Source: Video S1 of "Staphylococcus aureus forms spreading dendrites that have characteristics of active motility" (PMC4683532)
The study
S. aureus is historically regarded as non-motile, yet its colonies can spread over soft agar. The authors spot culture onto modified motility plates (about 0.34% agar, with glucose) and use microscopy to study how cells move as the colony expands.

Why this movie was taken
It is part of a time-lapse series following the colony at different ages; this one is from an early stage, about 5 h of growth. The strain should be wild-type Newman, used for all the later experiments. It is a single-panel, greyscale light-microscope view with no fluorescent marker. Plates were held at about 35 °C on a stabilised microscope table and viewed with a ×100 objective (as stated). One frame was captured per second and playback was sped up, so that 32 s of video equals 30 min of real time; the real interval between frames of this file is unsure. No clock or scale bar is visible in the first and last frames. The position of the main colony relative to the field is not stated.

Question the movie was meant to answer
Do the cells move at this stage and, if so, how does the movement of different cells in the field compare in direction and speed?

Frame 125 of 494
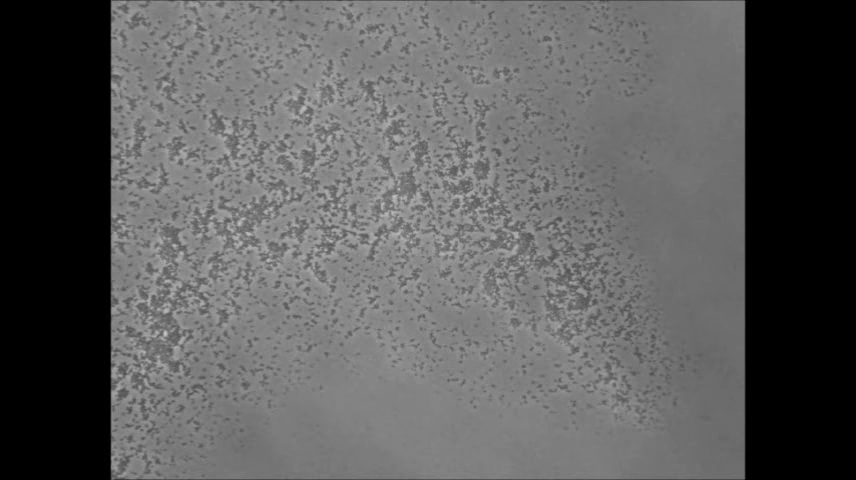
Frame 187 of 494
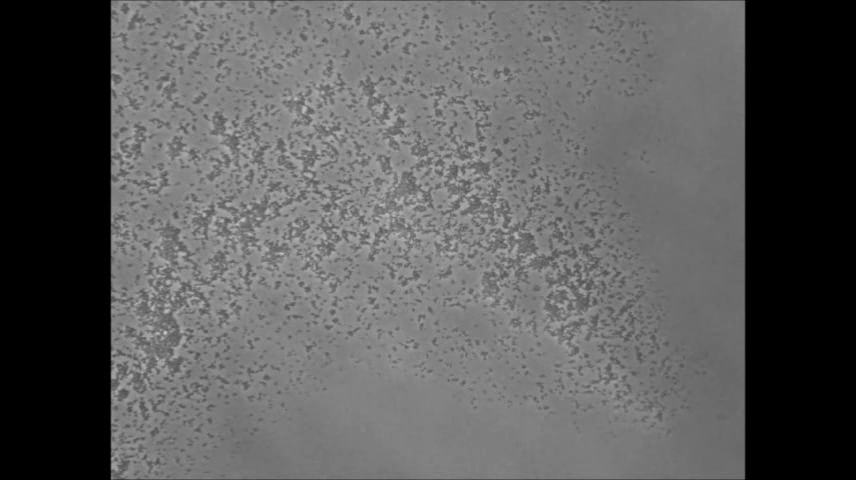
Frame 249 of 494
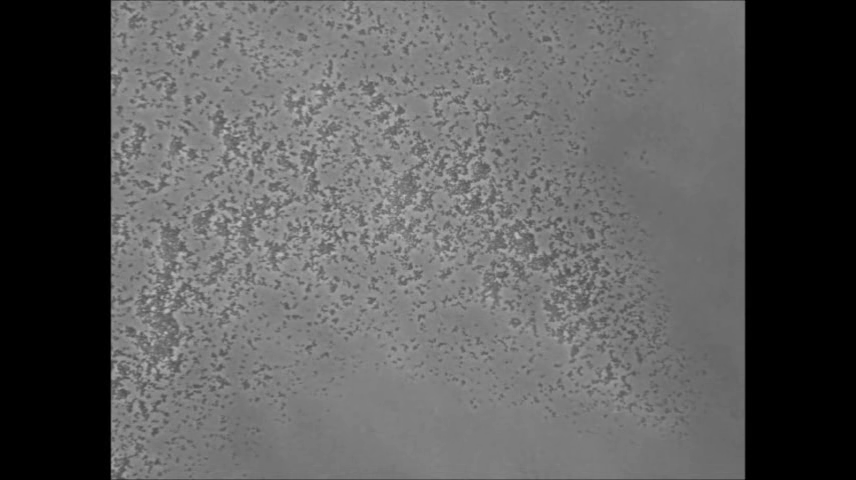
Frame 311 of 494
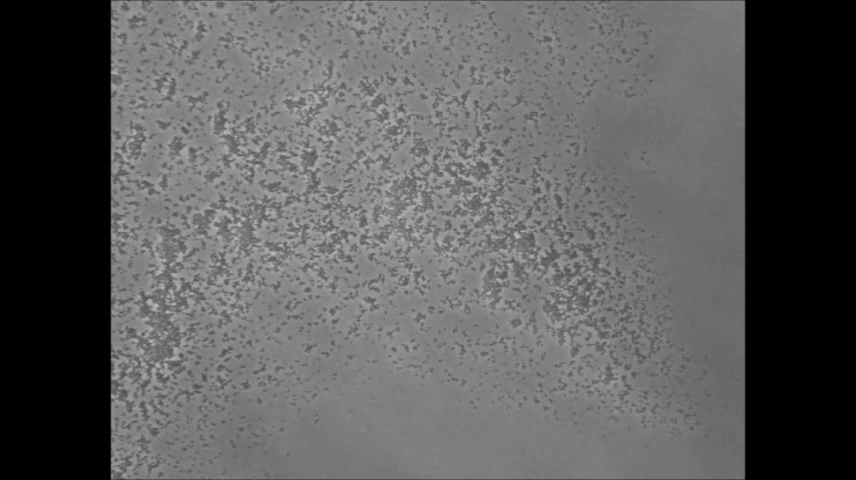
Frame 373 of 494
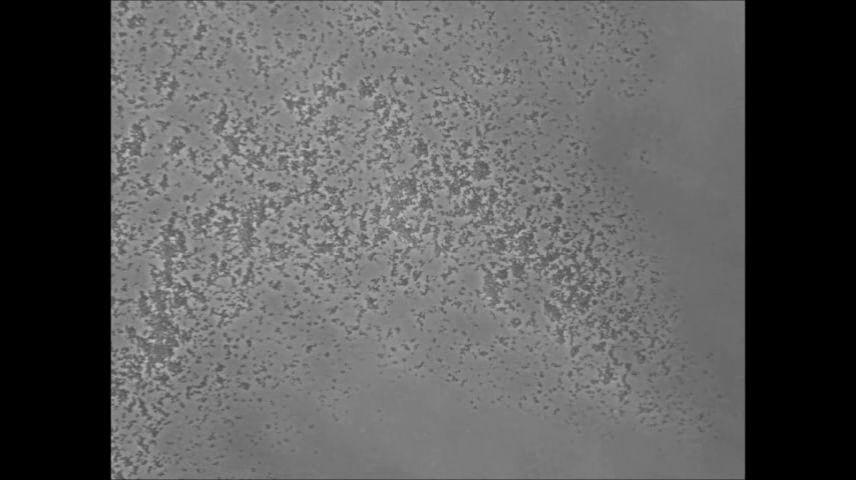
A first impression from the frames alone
The drift looks too weak to tear groups off, so release probably has another trigger. Seen: the outer end of the file and later the upper part of the column let go as groups and move off at the common speed. The notes word this as the current pulling them down. Inference from stated assumptions: if a coccus is about 1 µm wide and frames are about 1 s apart, the drift is near 0.1 µm/s and Stokes drag on a free cell in water is of the order of 1 femtonewton. Nearby agar could raise this severalfold, but it stays far below the piconewton-or-larger forces usual for adhesive bonds or capillary pinning. The current would then set the direction after release without causing it. Local film thickening, surfactant arrival or loss of a pinning contact are candidate triggers.

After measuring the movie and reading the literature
Why stuck bacteria let go into drift
In this one movie some staphylococci sit still while others are carried sideways by a slow flow, and one of two reported group releases is real, but what frees them, and whether the flow is strong enough to do it, was not settled.

What cannot be tested comes first: film height is not visible, the flow is not varied, and co-release inside the file and column was not measured. The cause of release therefore remains open.

Staphylococci here sit in a wet film on soft agar. The paper says they drift together on fluid. The pixels show that much of the texture stays put while other objects travel rightward between; sparse areas gave 619 moving segments and 360 still tracks, and kymographs show stopping and starting.

One of the two reported group releases holds. Bundles leave the bay-side file near frames 135-145 and 170-180 at roughly the drift speed; its outer end later loses about a third of its dark area and partly refills. The column's top gains dark area throughout, though a few streaks leave its edge. Motion is sideways rather than downward.

The reader argued that drag is about a femtonewton, so something else must trigger release. The clock is wrong: every sixth frame is a duplicate and the caption's speed-up implies about 2 s or more per unique frame. The scale is probably wrong too: Fig. 3's bar and similar dot sizes in all movies suggest about 1.3 µm per pixel, making a dot several micrometres wide. Trackable drifters diffuse sideways at about 0.02 px2 per frame (method checked), perhaps eight times below a free object of their size. Under linear response a held object bears at least 0.03-0.09 pN, depending on the estimate. That exceeds the reader's figure but is below a piconewton, so 'too weak' is neither shown nor refuted. Fast-diffusing cells would have escaped the tracker. A weak force also does not demand a trigger, since bonds can open thermally.

Signs of a trigger are mixed. Among 781 loosely defined releases in sparse areas, neighbours do not let go together beyond chance, but tracking errors dilute this test, and the strict set has only 18 events. Upstream arrivals are slightly raised before release (94/781 against 9.7% at 8 px), while arrivals from any side are not. Speed and motion energy rise gradually, as slow wetting might also produce.

The most economical reading is ordinary exchange between pinned and carried cells, at about 55%. PMC4850448 already shows still and floating cells together, and PMC5501909 describes flow against deposition. What remains new is one well-described file and a rough mobility estimate.

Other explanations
1. A local trigger as proposed (film thickening, surfactant arrival, depinning): about 20%. For: speed rises about 18% and motion energy about 47% over the movie, and water extraction with PSM wetting is established in PMC4850448. Against: no front by eye in the energy blocks and no co-release in the sparse areas. Film height is not visible.
2. Knock-off by arriving cells: about 10%. For: upstream arrivals within 8 px 94/781 (12.0%) against 434/4463 (9.7%), within 10 px 172/781 (22.0%) against 806/4463 (18.1%); one streak runs collinearly through the file's row. Against: from any side 161/781 (20.6%) against 930/4463 (20.8%), and at 6 px 47/781 (6.0%) against 317/4463 (7.1%); upstream 6 px is 3.5 against 2.9%. In the strict set the 8 px rates are 2/18 against 4.5% earlier in the dwell, too few to judge.
3. Tearing by drag of a viscous film: about 10%. For: drag is probably above the water-Stokes value. Against: only a force floor is known, and no test against flow is possible.
4. Artefact: under 5%. Stationary clumps fix the frame; regular duplicates were removed.

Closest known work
Nearest: PMC4850448 (opened, passages). S. aureus on soft agarose draws water; Brownian oscillation at 20 min, later lower cells look stationary while upper cells drift together at one speed; PSMs weaken surface tension. Same: still plus carried cells. Differs: the passages read give no release events or forces. Left as new: one described file that sheds and partly regains groups, and a rough mobility of trackable drifters.
PMC5501909 (opened, passages; review): cells carried in suspension and dropped when the flow lacks force; losing adhesins increases spreading. Same: flow against adhesion. Differs: deposition, no numbers.
Abstract or opening seen only: PMC3436756 (adhesins antagonise spreading), PMC5056675 (cell-surface PSMs), PMC6600117 (strong SpA-vWF bond; not shown on agar).

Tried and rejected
Whole-window correlation for drift: dominated by still cells. First trackers were biased to slow objects; a check returned nothing; replaced in a check. Pixel size from touching dots taken as 1 µm cocci (about 0.2 µm/px, force floor about 0.5 pN) set aside for the Fig. 3 scale. Mean-square sideways displacement (D about 0.065) probably includes path curvature; replaced by second differences, but kept as the lower force estimate. My earlier '40 times below a free coccus' is withdrawn as headline because dots are probably clusters (about 8 times), as is the suggestion that groups bear piconewtons, which was not measured. The co-release test had no visible group release inside its areas as a positive control, so its null is weak. No controlled test of a moving front was made beyond motion energy by x block.

